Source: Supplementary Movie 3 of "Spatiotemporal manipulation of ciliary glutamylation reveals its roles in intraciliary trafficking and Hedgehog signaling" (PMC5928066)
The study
The authors build a chemically inducible system to manipulate tubulin glutamylation in the primary cilia of living cultured mouse fibroblasts (NIH3T3). Rapamycin makes two protein tags, FKBP and FRB, bind each other. FRB is fused to MAP4m, a truncated microtubule-associated protein used as an anchor on the axoneme, the microtubule core of the cilium. FKBP is fused to CCP5CD, the catalytic domain of the deglutamylase CCP5.

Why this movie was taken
It tests the tool in a live cell. Cells co-express both fusions, were serum-starved for 24 h, and receive 100 nM rapamycin. Left: Cerulean3-FRB-MAP4m (cyan), the anchor. Middle: CCP5CD-Neon-FKBP (green), the enzyme domain. Right: merge. Arrows mark the ciliary axoneme region. Stated timing is one image every 30 s for 12.5 min, but the file has 36 frames, more than that gives; no clock is visible in the first and last frames, and the frame at which rapamycin is added is not stated. Scale bar 10 µm.

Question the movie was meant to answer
Where in the cell is each of the two proteins, and does either distribution change over the course of rapamycin treatment?

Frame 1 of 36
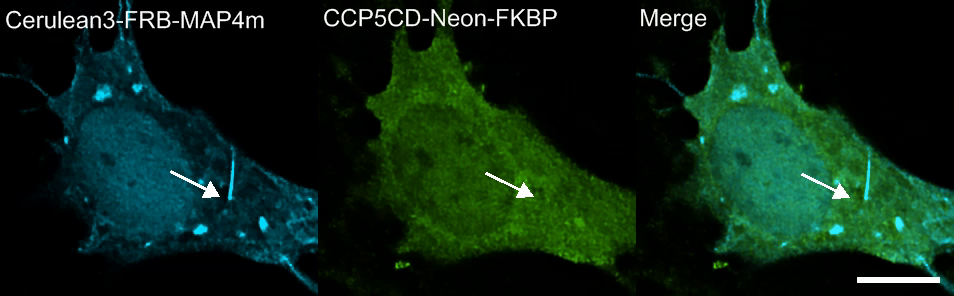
This serum-starved fibroblast has left the cell cycle far enough to grow a primary cilium, whose axoneme carries tubulin with glutamate side chains. Glutamylases add these chains and CCP-family enzymes trim them; CCP5 is known to remove the branch-point glutamate. The experiment asks whether rapamycin, by joining FKBP to FRB, can capture a freely diffusing CCP5 catalytic domain on an anchor already bound to the axoneme.

The anchor is in place: Cerulean3-FRB-MAP4m concentrates in a single thin rod beside the nucleus, about 6 µm long, as expected for a cilium. It is not exclusive to it, since a pool also fills the nucleus, lines the cell edge and thin processes, and collects in several bright cytoplasmic bodies, perhaps aggregates or vesicles of overexpressed protein.

CCP5CD-Neon-FKBP behaves as a soluble protein, spread through the cytoplasm and somewhat weaker in the nucleus, where dark patches are probably nucleoli. It forms no rod matching the anchor's, and the merge shows the axoneme with anchor signal alone. The two proteins therefore share a cell but are not visibly coupled at the cilium, which fits a state before rapamycin has acted, although the frame cannot show whether the drug is already present.

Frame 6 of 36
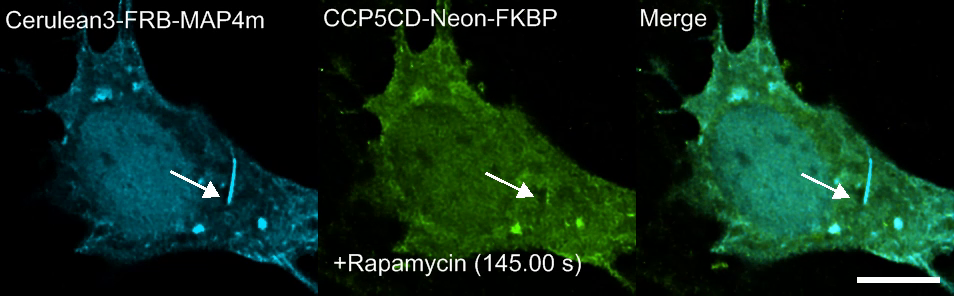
Rapamycin has begun to couple the two proteins, and the cytoplasmic anchor pool is the first to load strongly. CCP5CD-Neon-FKBP stayed diffuse through the preceding frames, then at the first frame labelled with rapamycin it concentrates in bodies just below the nucleus, near the cilium and above the nucleus that already held Cerulean3-FRB-MAP4m, and more weakly along the cell edge. On the body below the nucleus the enzyme excess rises about fivefold in this single interval. The anchor stays in the same places, so the enzyme is moving to the anchor. These bodies therefore expose FRB that can bind.

The axoneme starts to load in the same frame but lags: a faint short streak in the half of the anchor rod nearest the arrow rises above its pre-label level, while the far half shows nothing. The lag is probably due to the cilium's base, where entry of cytosolic proteins is known to be size-limited (PMC3765448), whereas cytoplasmic anchors are directly accessible.

The earlier frames now read as a pre-drug baseline. The 145 s equals five intervals of 29 s, so it probably counts from the movie's start, not from drug addition.

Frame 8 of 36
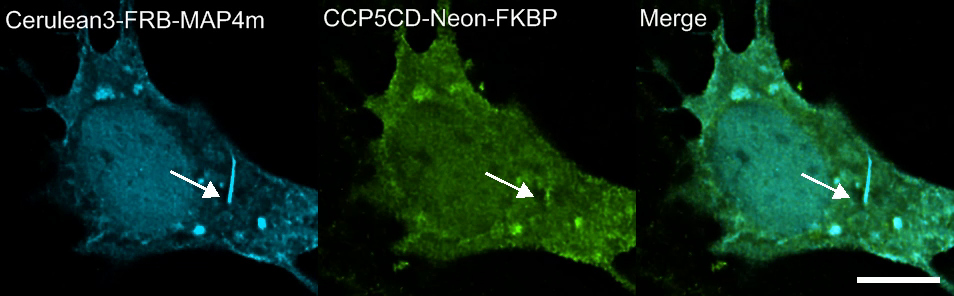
CCP5CD-Neon-FKBP is now reaching the axoneme. The faint streak beside the arrow persists through both new frames and ends clearly stronger, with the half of the Cerulean3-FRB-MAP4m rod nearest the arrow gaining most and the far half only just rising above the cytoplasm, so the merge remains dominated by anchor there. Capture starting at the ciliary base and moving outward would give this pattern, but the frames do not show which end is the base, and part of the streak could be cytoplasm next to the cilium.

The cytoplasmic bodies below the nucleus and near the cilium keep their enzyme without further gain, so most of their capture was complete within the first labelled interval.

The soluble pool is being drawn down where anchor competes for it: the cytoplasm between nucleus and cilium has lost roughly a fifth of its enzyme since before the label, while the whole-cell signal is nearly unchanged. The nucleus loses almost none, so its pool is not being emptied to supply the cytoplasm on this timescale. The anchor has not redistributed, so the enzyme is still the moving partner.

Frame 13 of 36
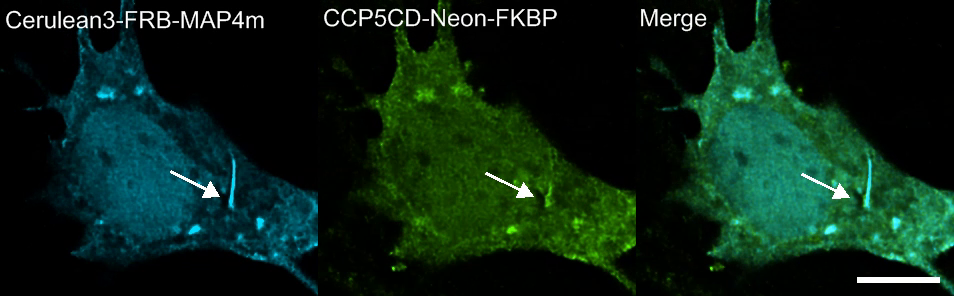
CCP5CD-Neon-FKBP is now accumulating on the axoneme itself. The streak beside the arrow is present in every frame of this interval and grows into a thread along the whole straight part of the Cerulean3-FRB-MAP4m rod, most complete around frame 11. Because it follows the rod's line, capture by the anchor now explains it better than neighbouring cytoplasm, the alternative left open earlier.

Loading is fast on this scale. The half nearest the arrow passes half of the level it reaches here within about 1 to 1.5 min of the first labelled frame and is brightest at frame 13. The far half gains less and has slipped back a little by then. Entry through the ciliary base, with the first free FRB sites binding incoming enzyme, could produce this gradient, but so could a cilium tilted partly out of focus. The enzyme is still too weak to alter the merge along the rod.

The anchor remains on the axoneme, and the lower cytoplasmic bodies show no further enzyme gain, so the cilium is filling later than they did. For comparison, a similar tag recruited to centrosomes in another cell line had a half-time near 18 s (PMC12084555), which fits slower access to the cilium. Binding does not show that glutamates are being removed, since nothing here reports glutamylation.

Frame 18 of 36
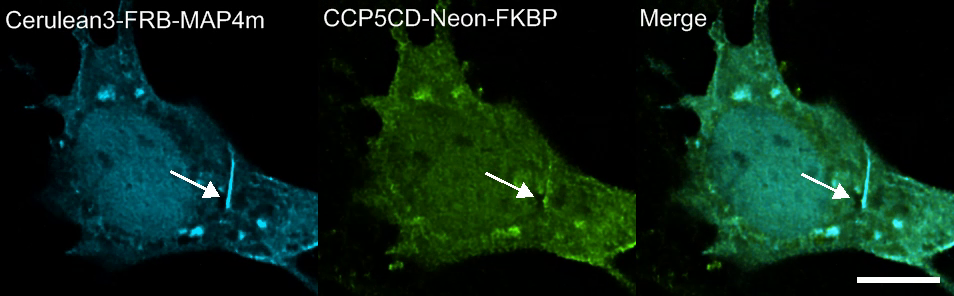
CCP5CD-Neon-FKBP stays on the axoneme but its signal falls back from the level reached at the end of the last interval. The loss is in the half of the Cerulean3-FRB-MAP4m rod nearest the arrow, which drops by more than a third, while the fainter far half holds or rises slightly, so the enzyme is now spread more evenly along the rod. The anchor barely changes. Release is unlikely, because rapamycin-linked FKBP and FRB normally stay together for much longer. Small movement of the cilium between or during exposures probably contributes, and so does noise in a weak signal. The early loading was far larger than these fluctuations and still stands.

The dim, bent tip at the rod's far end, which came and went in the earliest frames, is again clear and makes the rod look about 2 µm longer. A cilium flexing or tilting into the focal plane explains this better than axoneme growth, since the bright part keeps its length.

The cytoplasmic bodies shift a little, and one below the nucleus now looks paired, with enzyme still on it. That co-localisation through small movements fits stable rapamycin-linked complexes, while unbound enzyme remains abundant in the cytoplasm.

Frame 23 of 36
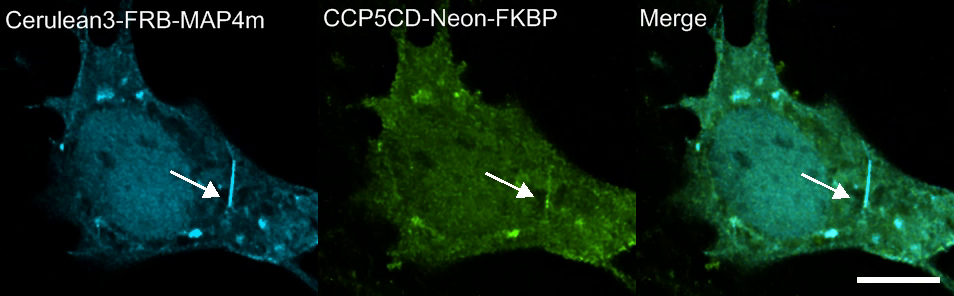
CCP5CD-Neon-FKBP remains on the axoneme at a fluctuating but roughly constant level, with no net gain over the last interval. Its thread is weakest midway, at frame 20, then returns over three frames and ends as a thin, nearly continuous line along the straight part of the Cerulean3-FRB-MAP4m rod. This is the coverage already seen soon after loading began, so it fits anchor along the cilium's length holding enzyme that arrived earlier. The half nearest the arrow still carries about twice the enzyme of the far half. Abundant enzyme remains in the cytoplasm, so the size of the soluble supply is probably not what limits loading.

The bright part of the anchor rod keeps its length, while its dim tip bends and fades by turns, supporting flexing or tilt over growth. Just beyond the near-arrow end, short dim anchor-bearing strands now appear in the cytoplasm, perhaps microtubules near the basal body or a part of the cilium's base coming into focus.

Below the nucleus, the paired body becomes a single compact one that keeps both proteins, perhaps by merging or by one part leaving the focal plane.

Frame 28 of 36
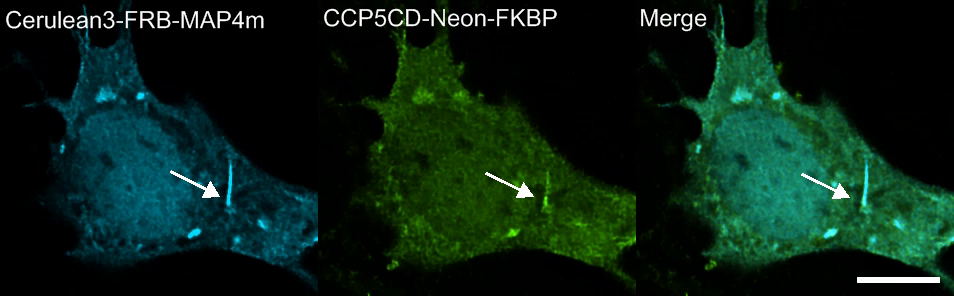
CCP5CD-Neon-FKBP rises again on the axoneme, almost entirely in the half near the arrow. That half brightens by roughly a third over the interval and widens at its end, while the thread along the rest of the Cerulean3-FRB-MAP4m rod stays thin and does not clearly gain. The uneven pattern seen since loading began is therefore strengthening.

The near-arrow end is probably the ciliary base: a dim anchor tail and then a small patch with both proteins appear just beyond it, while the bent tip at the opposite end fades. Enzyme entering there would meet free FRB first. However, the anchor itself also becomes relatively brighter toward this end as its far half dims, so the cilium is tilting or the focus is shifting, and part of the local enzyme gain is probably optical.

The body below the nucleus keeps anchor and enzyme. The one near the cilium loses anchor and enzyme together, as if it were dispersing or leaving focus. Enzyme across the cell fades slightly, so the axonemal brightening is not cell-wide. Enzyme also remains abundant in the cytoplasm, so recruitment is still partial.

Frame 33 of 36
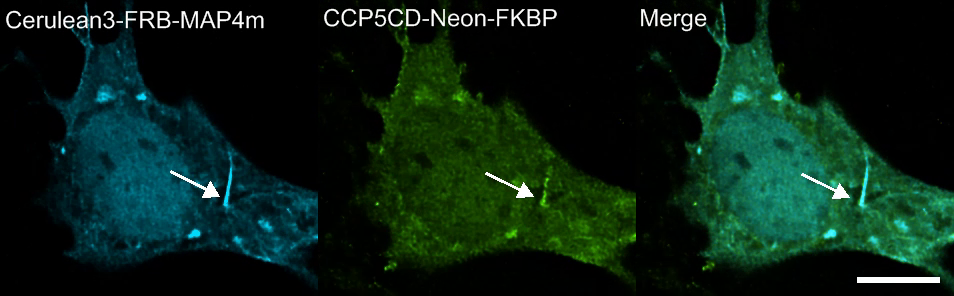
CCP5CD-Neon-FKBP remains bound along the axoneme and loading creeps upward, now in the far half too. Its thread thins, strengthens to a nearly continuous line one frame before the end, then finishes beaded, still strongest near the arrow. These swings are large, yet the far half averages about a quarter more than in the preceding five frames although enzyme fluorescence across the cell keeps fading slowly, as bleaching would cause. The enzyme line tilts with the Cerulean3-FRB-MAP4m rod, as expected if it is held on the axoneme and not lying in nearby cytoplasm.

The near-arrow end now looks more convincingly like the ciliary base. The patch beyond it gives way to fine anchor-bearing strands, one arcing into the cytoplasm beside the cilium, while the opposite tip curves freely. These strands are probably cytoplasmic microtubules, which the MAP4 fragment could also bind, near the basal body; membrane folds could look similar.

The rod's changing angle and bend fit a flexing cilium or shifting focus, so the beading need not mean enzyme is leaving. Anchor still dominates the merge, and unbound enzyme remains plentiful.

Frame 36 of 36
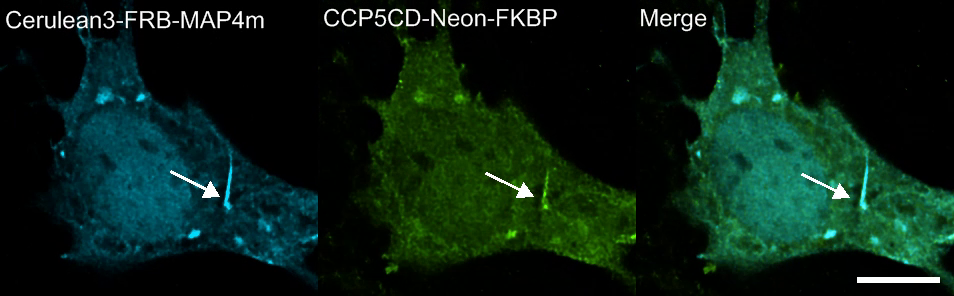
CCP5CD-Neon-FKBP ends the movie held on the axoneme, as a tapering, nearly continuous line along most of the Cerulean3-FRB-MAP4m rod and strongest near the arrow. The beading of the previous frame fills in without a lasting gain, which supports flexing or focus, not enzyme release, as its cause. A small foot at the presumed base carries both proteins, perhaps anchor near the basal body, while the arcing strand beside it becomes harder to follow.

Across the movie, the anchor stays on the axoneme and in its nuclear pool, although the body nearest the cilium loses about half of its anchor and its enzyme with it. The enzyme changes from diffuse to partly captured. The cytoplasmic bodies below the nucleus and near the cilium load within one interval of the label; the cilium starts at the same time, takes a few minutes to reach its first peak, dips, and recovers to a similar or slightly higher level. That sequence fits rapamycin-driven FKBP–FRB binding, with entry through the ciliary base probably slowing the second step. Recruitment is incomplete: much enzyme remains cytoplasmic, and the remaining bodies still hold some. The axoneme does not visibly shorten, but whether its glutamates have been trimmed cannot be read here.

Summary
Cerulean3-FRB-MAP4m binds the axoneme of this fibroblast's cilium and offers FRB sites. Rapamycin lets these capture soluble CCP5CD-Neon-FKBP. Times below assume about 29 s per frame, from the 145 s label at frame 6; 36 frames then last about 17 min, longer than the stated 12.5 min.

In frames 1–5 (0–2 min), the anchor marks the axoneme while the enzyme is diffuse. At frame 6, the first labelled with rapamycin, the enzyme fills anchor-bearing cytoplasmic bodies, appears weakly at the cell edge, and starts a faint streak on the cilium. The ciliary signal passes half of its first peak around frame 8 (1 to 1.5 min after the label), extends along the rod by frame 11 and peaks near frame 13 (6 min). It then falls and fluctuates, with a low at frame 20 (9 min), recovers most strongly near the presumed base by frame 28 (13 min), and ends as a tapering line at frame 36 (17 min) at a similar or slightly higher level. The delay behind the bodies probably reflects restricted entry through the ciliary base. The axoneme does not visibly shorten. The cytoplasm beside the cilium loses enzyme early, yet much stays unbound.

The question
Cerulean3-FRB-MAP4m is on the axoneme from start to finish, with further pools in the nucleus, cytoplasmic bodies and cell edge; its overall distribution does not change, except that the body nearest the cilium loses about half its signal late on. CCP5CD-Neon-FKBP does change: it is diffuse and absent from the axoneme in frame 1, in cytoplasmic bodies and a faint ciliary streak at frame 6, along the rod by frame 11, and a clear line in frames 28 and 36. The movie answers the question clearly for direction and final location, and reasonably for the early kinetics; the later ups and downs are partly movement, focus and noise. One cell without a vehicle control cannot prove rapamycin is the cause, and enzyme activity is not reported.

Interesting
First, cytoplasmic bodies load within one interval, the cilium over several minutes. The bodies are an off-target sink, but they do not appear to feed the cilium later: the body below the nucleus dims only as much as the whole cell does, as bleaching would cause, and the one near the cilium loses enzyme together with its anchor. I am confident of the order and fairly confident that no large transfer is visible. Photoactivating enzyme on the bodies and sampling cells with less anchor would test this.

Second, enzyme is strongest near the presumed base, and more so than the anchor. Relative to displayed anchor, the near half holds about 2.8 times as much enzyme as the far half in frames 9–13 and about 2.3 times in frames 32–36. Entry at the base followed by capture at the first free FRB could produce this, with slow filling of the far half; tilt alone would affect the anchor equally, unless the two channels differ in focus or display scaling. Confidence is moderate. A basal-body marker and z-stacks of unscaled data would decide.

Third, the nucleus holds abundant anchor, yet enzyme neither concentrates there nor drains away when the cytoplasm beside the cilium loses about a quarter of its enzyme between frames 5 and 13; the nucleus loses under a tenth. The enzyme fusion may cross nuclear pores slowly, or nuclear anchor may hold what is already inside. The observation is fairly secure, the cause unknown. Photobleaching nuclear enzyme before and after rapamycin, and immunoblotting for intact anchor, would separate these.

